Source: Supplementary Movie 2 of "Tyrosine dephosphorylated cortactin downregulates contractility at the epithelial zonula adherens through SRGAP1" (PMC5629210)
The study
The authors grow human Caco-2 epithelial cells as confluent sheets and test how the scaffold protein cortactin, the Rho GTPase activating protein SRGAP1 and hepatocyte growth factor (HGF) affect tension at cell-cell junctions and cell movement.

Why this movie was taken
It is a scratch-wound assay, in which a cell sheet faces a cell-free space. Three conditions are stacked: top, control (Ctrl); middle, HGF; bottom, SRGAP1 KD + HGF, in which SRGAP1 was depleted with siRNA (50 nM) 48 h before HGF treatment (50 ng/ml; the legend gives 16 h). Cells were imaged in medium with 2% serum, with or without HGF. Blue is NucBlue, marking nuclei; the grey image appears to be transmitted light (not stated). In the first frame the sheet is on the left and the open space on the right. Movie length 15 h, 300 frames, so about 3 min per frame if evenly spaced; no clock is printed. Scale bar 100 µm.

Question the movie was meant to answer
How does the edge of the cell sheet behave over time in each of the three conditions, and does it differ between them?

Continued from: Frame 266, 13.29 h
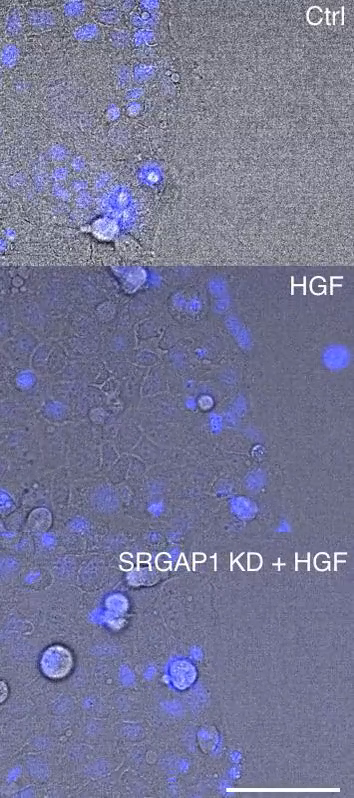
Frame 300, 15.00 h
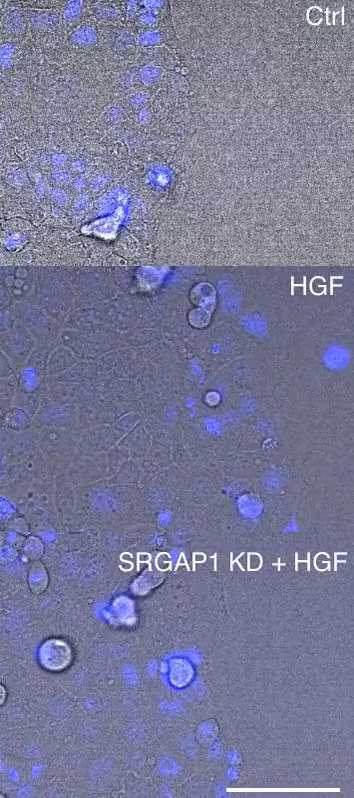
The HGF sheet keeps advancing as a linked front while SRGAP1-depleted edge cells have stalled. In 1.7 h, upper-edge HGF nuclei gain about 10-15 µm and lower ones about 6-15 µm. In the knockdown, the lower pair and large rounded cell hold position or slip back 2-3 µm, and control nuclei gain about 3-10 µm, so the depleted edge is now the slowest. This third lagging interval fits depletion limiting sustained HGF-driven migration; its effect on the onset was patchier. Unchecked junctional contractility could be the cause, but tension is not measured and each condition is one field.

The depleted cell with bar-like chromatin still has not separated it at 15.00 h, 3.7 h after condensing.

Behind the upper HGF edge, the cell with two chromatin clumps sharpens into a smooth round outline, elongates by 14.70 h and pinches into two lobes by 15.00 h. That revives cytokinesis, but the furrow is one-sided and NucBlue spans the waist, so faulty division or blebbing remains possible.

The rounded control cell blebs vigorously around 13.85-14.15 h, then smooths into a wedge, so its blebbing was reversible. The new control daughters lose their rounded outlines by 13.60 h, probably respreading.

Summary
Caco-2 cells move into the gap as a joined sheet: edge cells spread and pull, and followers are carried through junctions. In other epithelia Rac-driven lamellipodia power this, and RhoA-driven actomyosin tension restrains or coordinates it. From about 1.35 h, HGF-treated edge cells clearly outpace control. By 3.81 h the HGF upper-edge nuclei have gained roughly 75 µm and control nuclei about 2-20 µm. SRGAP1-depleted edge nuclei range from 15 to 70 µm: the uppermost runs as fast as HGF, then its nucleus slips back about 24 µm between 5.6 and 8.4 h. The HGF front slows, with a smooth margin and stalled upper nuclei (about 5.6-8.4 h), while most of the depleted edge keeps a similar pace until about 10.8 h. From then to 15 h the HGF front gains 16-36 µm along its length and the depleted front only 0-6 µm. Overall the nuclear front gains about 100-130 µm with HGF, 60-80 µm after depletion and 5-35 µm in control. The HGF sheet never visibly scatters. Cells divide in all three fields, including at the HGF margin (4.21, 4.82 and 5.27 h), in the knockdown (2.56 and 6.32 h) and in control (10.38 and 13.29 h), so slow sheets are not growth-arrested.

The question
Partly answered. All margins advance and stay connected, but HGF cells go farthest, SRGAP1-depleted cells are intermediate and control cells move least. Comparing 0.00, 3.81 and 15.00 h shows the ranking. The early difference between the HGF-treated sheets is patchy, since one depleted edge cell matches HGF; from 3.81 to 9.58 h their speeds are mostly similar. The late stall of the depleted edge, after 10.79 h, is the most uniform difference. Depleted cells still exceed control overall, so HGF probably needs SRGAP1 only partly, or knockdown is incomplete. One field per condition, uneven starting edges, no knockdown without HGF and no tension readout prevent a firm conclusion.

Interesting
1. HGF-driven advance comes in phases: a fast start, a stall, then partial recovery. Met signalling may adapt, or edge tension may build. The slowing is clear at the upper edge; the cause is a guess. Image Met/ERK activity, replenish HGF, and cut the margin with a laser while imaging myosin.

2. Later mitoses are slow. Two neighbouring depleted cells hold bar-like chromatin for about 3 h (7.5-10.3 h) and a third from 11.29 to 15.00 h, none visibly separating it. With HGF alone, one cell waits about 3 h (to 10.59 h) and another about 2 h (to 11.64 h), but both then divide; edge cells early on took well under an hour. Depletion might worsen the delay, but repeated illumination can itself prolong mitosis [PMC10620154], and NucBlue binds DNA. The delays are clear; a link to depletion is weak with so few cells. Time mitoses across fields at lower light dose, without dye, and with SRGAP1 rescue.

3. An SRGAP1-depleted cell stays spherical and undivided from 3.81 to 15.00 h, the large edge cell also rounds by 7.37 h, and one HGF cell pinches one-sidedly at 15.00 h with chromatin across its waist. Excess contractility, failed mitosis or detachment could explain these; my confidence is low. Add a death dye, phospho-histone H3, phospho-myosin and labelled anillin.

